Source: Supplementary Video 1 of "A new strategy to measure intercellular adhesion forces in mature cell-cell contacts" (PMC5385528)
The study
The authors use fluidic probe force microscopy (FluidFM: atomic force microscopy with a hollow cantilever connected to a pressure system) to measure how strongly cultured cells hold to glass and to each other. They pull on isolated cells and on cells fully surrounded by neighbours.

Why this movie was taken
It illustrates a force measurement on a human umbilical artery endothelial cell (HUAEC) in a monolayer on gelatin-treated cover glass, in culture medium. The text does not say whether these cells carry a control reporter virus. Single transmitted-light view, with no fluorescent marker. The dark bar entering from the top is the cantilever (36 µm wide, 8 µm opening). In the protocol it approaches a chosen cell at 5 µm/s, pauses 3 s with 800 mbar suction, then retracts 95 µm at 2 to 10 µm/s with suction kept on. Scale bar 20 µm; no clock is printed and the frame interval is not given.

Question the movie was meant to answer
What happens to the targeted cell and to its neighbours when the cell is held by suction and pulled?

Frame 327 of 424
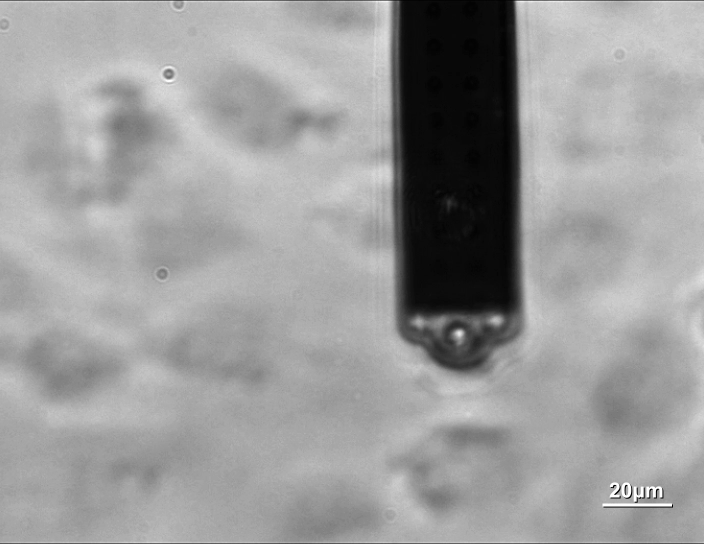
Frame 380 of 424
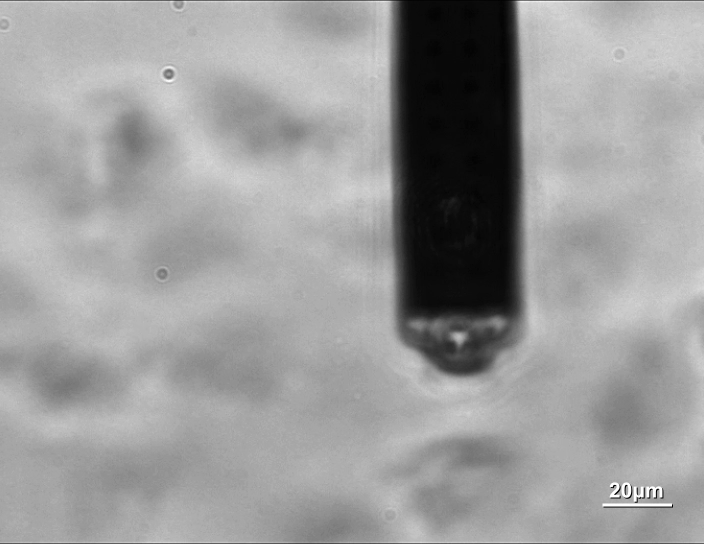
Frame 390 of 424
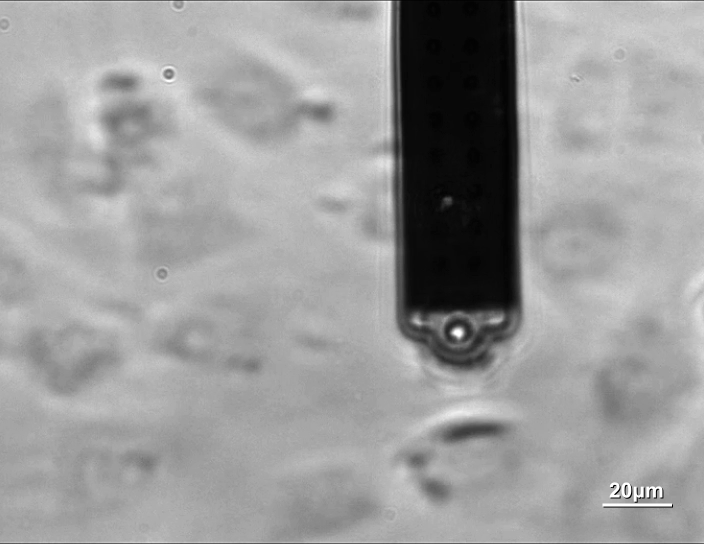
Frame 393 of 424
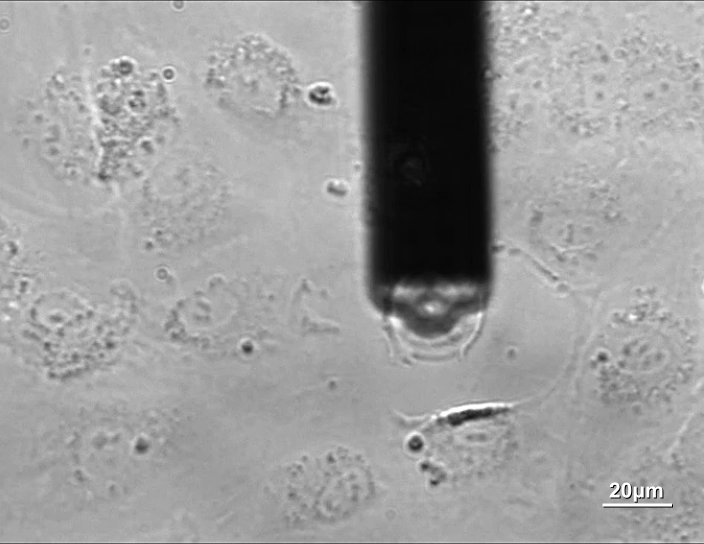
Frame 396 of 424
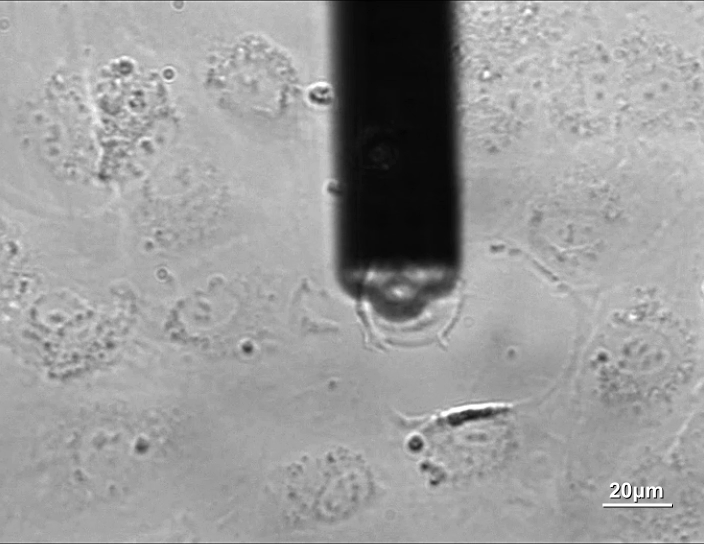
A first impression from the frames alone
One thick ridge with a fine spike forms on a single side of the gap, within the pull itself. Seen: no such ridge is present at frames 194 to 242. The neighbour's target-facing edge looks flattened from about frames 291 to 303, is a dark band by 327, and is a sharp ridge about 20 µm long with a tapering spike from 393 on. The curved line bounding the rest of the gap stays thin. Inference: if the sustained still phase was the protocol's 3 s pause, the ridge appeared within a few seconds. That is fast for active remodelling and favours passive elastic recoil or folding of a lamella, or target membrane and cortex torn off onto the neighbour. The last option would mean the break was partly cohesive (cell tearing) rather than a clean release of cadherin bonds, which would change what the force means.

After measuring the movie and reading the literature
One neighbour recoils and thickens when cell removed
In one of three movies of endothelial cells being peeled out of a sheet by suction, one neighbouring cell shifted back by 2 to 3 micrometres within a few seconds and a thick ridge about 22 micrometres long appeared on its freed edge.

The test of repetition came out against a general claim. Of nine cells bordering the three endothelial gaps, only one shows interior movement above 1 µm; the other eight moved 0.04-0.51 µm. A large ridge appears in one of three endothelial pulls and not in the fibroblast pull. What follows describes one event.

In that event, the cell below the target has no ridge before the pull. Afterwards a dark band 22 µm long and 3.6 µm wide, with a bright front and a fine spike, borders the gap and stays to the end. It is not an old fold brought into focus: against pre-pull frames of equal defocus, edge contrast is the same before the event but 127 against 44 at frame 389 and 178 against 31 at 391.

The neighbour's interior also moved. A particle at its margin shifted 3 µm away from the gap, its nucleoli 2.5 µm and its far-side organelles 0.8 µm, while distant cells stayed in register. The ridge front lies about 3-5 µm behind the former limit of its organelles. Debris alone would not do this. I infer that the margin sprang back and piled up, but no label shows whose membrane it is.

Movement is undetectable before about frame 280 and reaches 1.6 µm by 300. The 3 µm reached by 316 rests on extrapolated defocus correction, though the final in-focus shift agrees. Retraction runs from about 237 to 369, and its rate fits 10 µm/s. On that assumption half the recoil takes about 1.3 s and nearly all about 2.4 s. The band sharpens as a tail under the tip vanishes.

The original reading needs trimming. 'One side only' is too strong: a short beaded rim appears upper right and the right border line moved 1.2-1.4 µm, although those cell bodies moved at most 0.5 µm. Cell tearing is untested and not required. 'Passive' is untested: stored contractile tension and fast contraction look alike. Lifting of the margin by the target before collapse is a serious rival.

The parts of the paper I read mention junction rupture but not the neighbour; Fig. 1a draws it unchanged. Recoil on tension release is known from laser cutting. I found no report of it in a FluidFM monolayer pull, in a limited search. What remains new is one case; labelled neighbours, inhibitors and repeated pulls would be needed to say more.

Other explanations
1. Neighbour margin dragged or lifted by the still-attached target, then collapsing when the last link breaks: about 22% as main driver. For: a broad dark zone over its upper half at 296-312 narrows to a band by 318-320, and only one cell is affected, as a local strong attachment would give. Against: the particle moves away from the target from the start; the dark zone is seen only out of focus.
2. Target membrane or cortex as the WHOLE ridge: about 10%. A passive deposit would not by itself move the nucleoli and far-side organelles, but a deposit plus recoil would look the same. As PART of the ridge or the spike: about 35%, untested. The upper-right beads, the SV3 clump and the tail lost at 318-320 keep it open.
3. Active remodelling alone: about 5%; fast and tied to detachment, no later growth.
4. Old fold revealed by refocusing: under 2%.
5. Drift, splice or repeated frames: under 1%; distant cells return to register.

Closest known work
Nearest opened: PMC10366990, laser microdissection of Drosophila tissue: cutting releases tension and gives recoil whose initial speed reports prior tension. Same principle; differs in organism, in cutting rather than peeling, and I saw no ridge in the passages read.
PMC6424563 (opened): junction vertices recoil after laser ablation in Xenopus epithelium; one junction cut, no cell removed.
PMC5385528 (opened): source, same pull, no neighbour recoil found.
PMC12996985 (opened by keyword): FluidFM detachment of cells on a monolayer; no match for neighbours, recoil or gap.
PMC4387530 (opened by keyword): uro-epithelial stimulation; no match.
Abstract only: PMC10103301 (FluidFM with traction force microscopy on individual cells) and PMC13738708 (single-cell laser injury in endothelial monolayers; distinct first-ring response, calcium and lipid focus).
Left as new: one example of neighbour recoil with a margin ridge during a FluidFM pull. General knowledge, unopened: recoil of fibroblast tails and scratch margins.

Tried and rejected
Refocus artefact: rejected by matched-focus comparison. Drift: 2 px, corrected. Repeated frames: none. My earlier 0.06 px tracking error was in-sample; the held-out error is 0.14 px rms (0.38 maximum) and the two references disagree by up to 0.7 px, so sub-0.2 µm motion is not claimed. Particle values after about frame 300 are extrapolated; tracks after 332 discarded because the object was lost. 'Ref upright' track unstable, unused. Displacement-map shifts by the cantilever or vacated cell are false matches; left-side recoil not claimed. Whole-nucleus templates failed (NCC 0.29-0.39); nucleoli used (0.75). Search for the same recoil in SV3 and SV4: negative in 6 of 6 bordering cells, by a measurement that does detect the 2.5 µm SV1 shift; SV3/SV4 pixels are coarser (0.54 µm), and a thin-margin recoil without body shift could be missed.

